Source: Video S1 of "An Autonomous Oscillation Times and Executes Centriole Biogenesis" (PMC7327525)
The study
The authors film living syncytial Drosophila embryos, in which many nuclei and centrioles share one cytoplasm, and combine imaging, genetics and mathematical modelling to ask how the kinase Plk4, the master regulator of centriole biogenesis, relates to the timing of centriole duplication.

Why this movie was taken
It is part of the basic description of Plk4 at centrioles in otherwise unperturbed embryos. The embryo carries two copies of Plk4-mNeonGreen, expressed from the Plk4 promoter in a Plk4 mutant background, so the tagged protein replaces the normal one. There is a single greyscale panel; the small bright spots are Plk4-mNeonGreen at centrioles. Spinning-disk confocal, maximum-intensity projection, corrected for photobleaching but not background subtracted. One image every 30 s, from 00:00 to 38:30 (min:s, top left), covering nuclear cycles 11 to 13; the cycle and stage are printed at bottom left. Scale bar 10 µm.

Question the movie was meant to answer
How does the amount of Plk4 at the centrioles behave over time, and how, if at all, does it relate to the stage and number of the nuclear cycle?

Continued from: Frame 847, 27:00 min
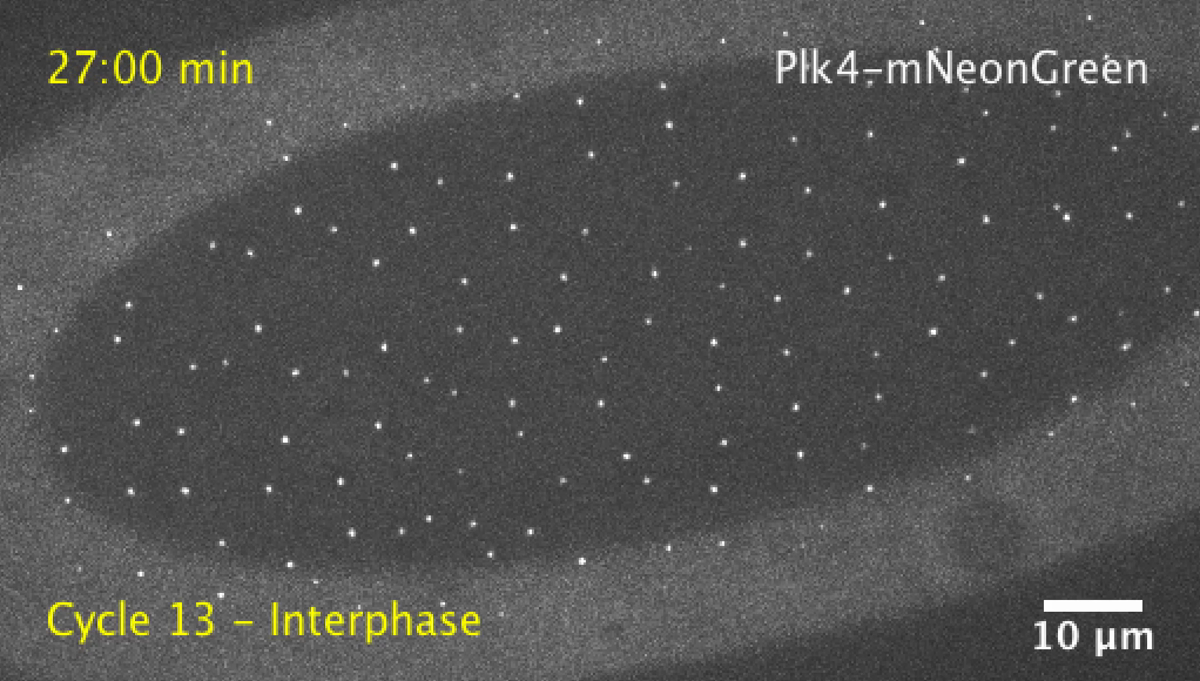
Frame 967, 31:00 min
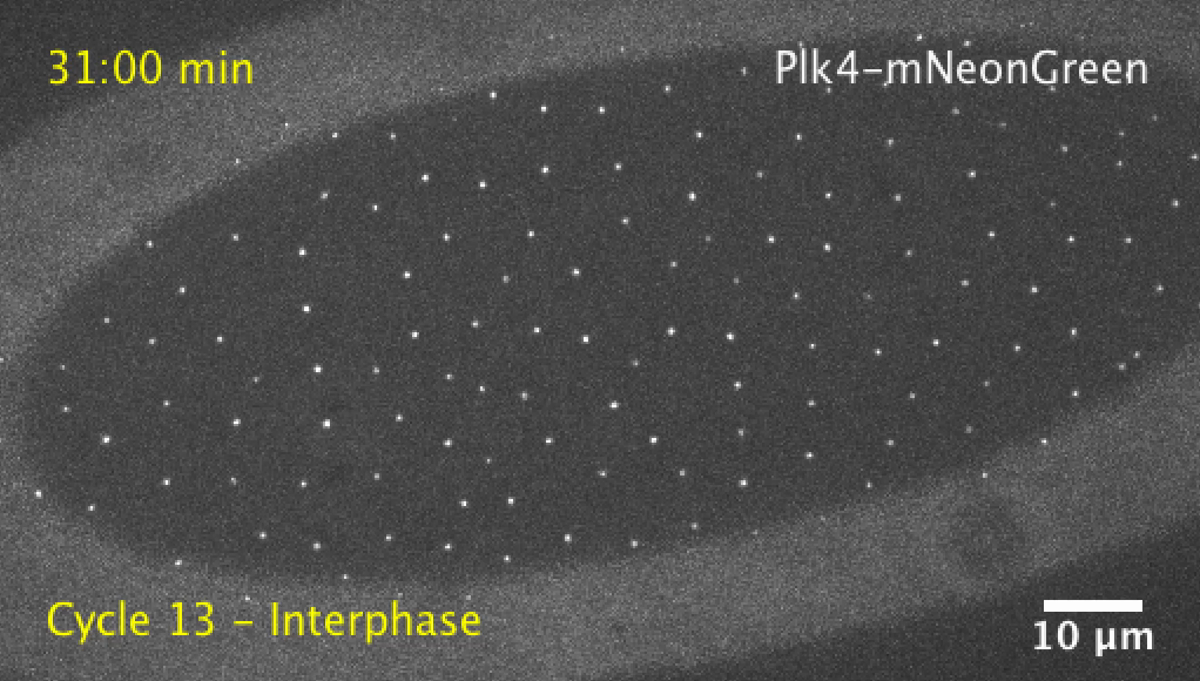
The centrioles hold a long Plk4 plateau and then begin to release it slowly, still in cycle 13 interphase. Plk4 is highest at about 28:00–29:00 and then slips gradually, by only about 10–15% at 31:00, while the cytoplasmic signal stays similar. The slip is clearest near the narrow end, about 20%, and slight in the middle of the region in view. This start is gentler than the falls in cycles 11 and 12, but three successive cycles now show the fall starting before labelled mitosis. The high lasts until about 8 min after the trough, which supports a longer loading phase; peaks about 10–11 and then 15 min apart fit a rhythm that slows as cycles lengthen.

Release again varies between centrioles. In one pair, the initially brighter member dims first, while a centriole near the narrow end stays bright at 31:00. This supports local activity or Asterless binding, not load alone, in setting release. One faint centriole never catches its partner, so equalisation is incomplete.

Centrosome separation slows: one pair widens from 4.6 to 6.6 µm by 29:00, then to about 7.4 µm. The inward drift near the narrow end also stalls around 29:30, consistent with a transient post-mitotic flow.

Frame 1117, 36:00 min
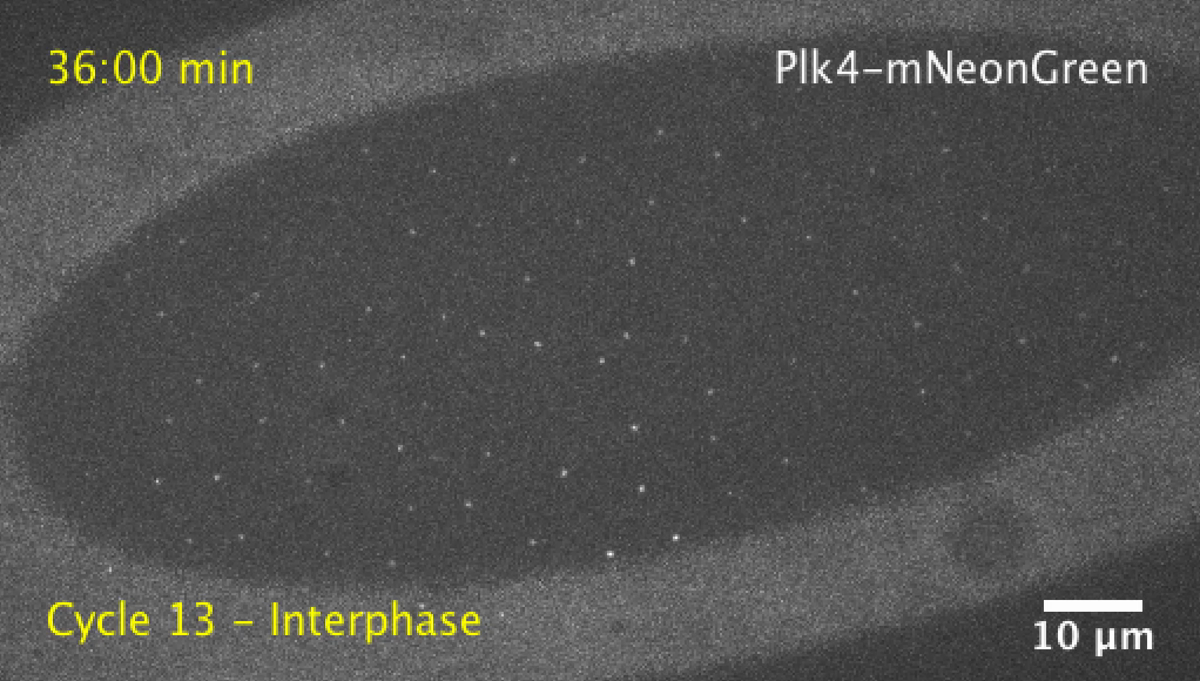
The centrioles shed most of their Plk4 while cycle 13 is still in interphase. Plk4 holds fairly well to 32:30, then drops widely by 34:00. By 36:00 many centrioles are near or below the cytoplasmic haze, which itself changes little, and those still visible hold roughly a third of the peak level. Cycles 11 and 12 had lost a similar share by the end of interphase, so in all three cycles mitosis is not needed for most of the release. From other work, the Plk4 pulse helps set when and for how long the daughter's cartwheel grows (PMC5881511, PMC9450887), so this emptying probably contributes to ending that window; cartwheels are not labelled here.

Release remains staggered. The late holder near the narrow end weakens by 33:30, another nearby stays strong until 35:00, and a few along one flank remain clear at 36:00. The 21:00 trough is now at least 15 min past, against 13 min between the previous two, which supports a slowing rhythm.

Centrioles near the narrow end also move 4–7 µm toward it between 32:30 and 35:00, reversing the earlier inward drift, probably a returning cortical flow.

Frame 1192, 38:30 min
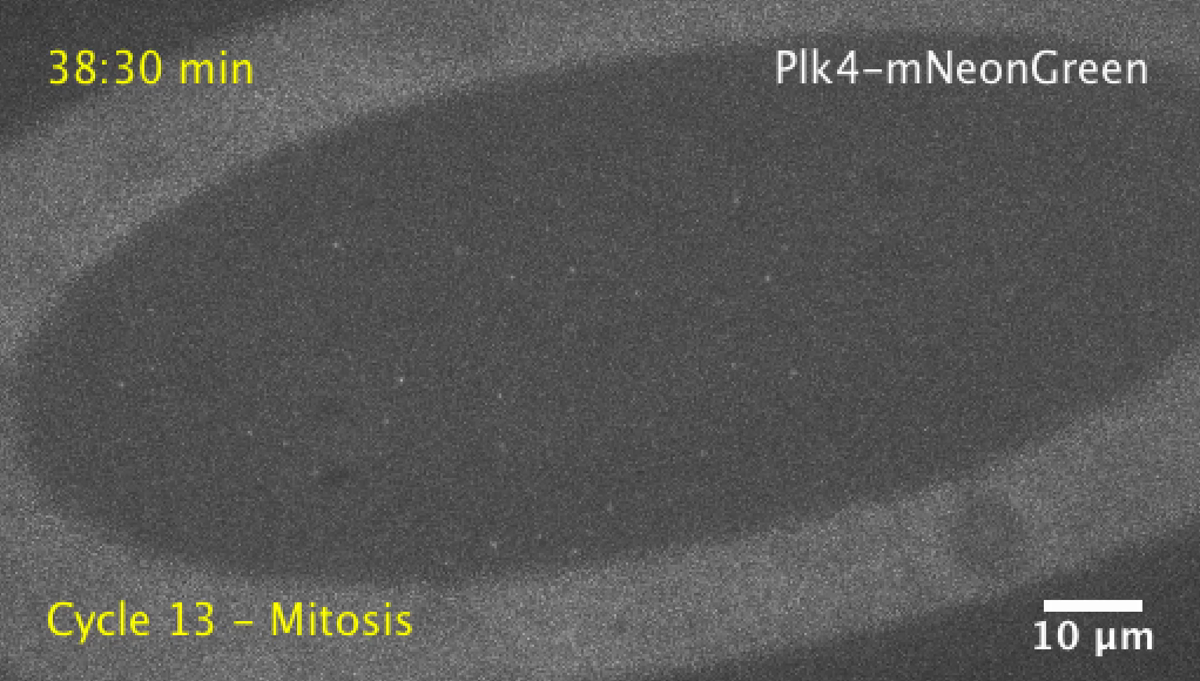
The centrioles empty almost completely of Plk4 as the embryo enters cycle 13 mitosis, closing the third wave. Many still hold a little at 36:30, and scattered ones remain clear at 37:00, when mitosis is first labelled. By 37:30 nearly all are at or below the cytoplasmic haze, including most of the late holders along the flank, and only a few faint spots persist at 38:30. Most release thus precedes mitosis, but the last part runs into it, as in cycles 11 and 12.

No field-wide reloading is visible, so the true trough may come later. It is already about 17 min past the 21:00 one, against 13 min between the previous two, confirming that the rhythm slows as cycles lengthen. Each cycle thus had one Plk4 pulse, which began falling in interphase and emptied around mitosis. A self-limiting Plk4 oscillator or cell-cycle control could both produce this; separating them requires perturbing the cell cycle or Plk4.

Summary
Centrioles in this shared cytoplasm take up and release Plk4 in one wave per nuclear cycle. From other work, Asterless recruits Plk4, which then helps start one daughter per mother through Ana2 and Sas-6. None of these partners is labelled here.

In cycle 11, centrioles loaded Plk4 to a high at about 02:30–03:00, began losing it in interphase and were nearly empty by 07:30–08:00. Reloading began at 09:00, in mitosis, as mothers and daughters appeared to disengage. The second wave peaked at about 13:00–13:30 and declined from 15:00 to a flat trough at about 20:00–21:00. The third began at 21:30, was highest at about 28:00–29:00, slipped slowly until 32:30, then fell faster and had nearly emptied by 38:30.

Within each interphase, centrosome partners moved apart. Visible centrioles in the same region roughly doubled from one high to the next (about 30, 55 and 110), as expected if duplication kept succeeding. Probably, active Plk4 promotes its own release, but the movie does not show the mechanism.

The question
The movie clearly shows that centriolar Plk4 oscillates, rising from late mitosis into interphase, falling to roughly a third of its peak before labelled mitosis and reaching its minimum in mitosis. The highs around 02:30–03:00, 13:00–13:30 and 28:00–29:00, and the lows around 08:00, 20:00–21:00 and 37:30–38:30, show this. The wave lengthens with cycle number: peaks lie about 10–11 and then 15 min apart, and the first two troughs are about 13 min apart, with the next at least 16–17 min later.

It answers the rest only partly. The first rise is already under way at 00:00, and the last trough may be incomplete. Peak height is similar in cycles 11 and 12 and about 10% lower in cycle 13, but the brightest spots saturate in the display, so the true change in amplitude is uncertain. In other work, the amplitude tends to fall and the period to rise from cycle 11 to 13 (PMC9450887), which agrees in direction. This movie cannot separate an autonomous oscillator from cell-cycle control. In a companion movie of an embryo arrested in interphase by cyclin knock-down, centriolar Plk4 still falls and rises again and the centrioles roughly double, so mitosis is not required for a further wave, though residual Cdk activity is not excluded.

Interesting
1. Neighbouring centrioles release Plk4 at different times, and a brighter one can empty first (15:30–18:30). Local Plk4 activity or Asterless binding may set release. I am fairly confident of the stagger, less of its cause, since depth may contribute. Tracking single centrioles in 3D with labelled Asterless, and with reduced-activity Plk4, would test it.

2. Reloading begins close to apparent disengagement, before labelled interphase (09:00–10:30, 21:30–23:30). One event may license the other, or both may follow falling Cdk1 activity. The timing is well supported, causality is not. Imaging Plk4 with mother and daughter markers while delaying mitotic exit or blocking separation would help.

3. Partners often load unequally, then many equalise, while a few never do (10:30–14:00, 24:30–31:00). New mothers may still be acquiring Asterless, which in other fly embryos they first take up on separating from their mothers (PMC4046630). Confidence is moderate, because age is unmarked. Photoconverting a stable centriole protein to mark age while measuring Asterless and Plk4 would test this.

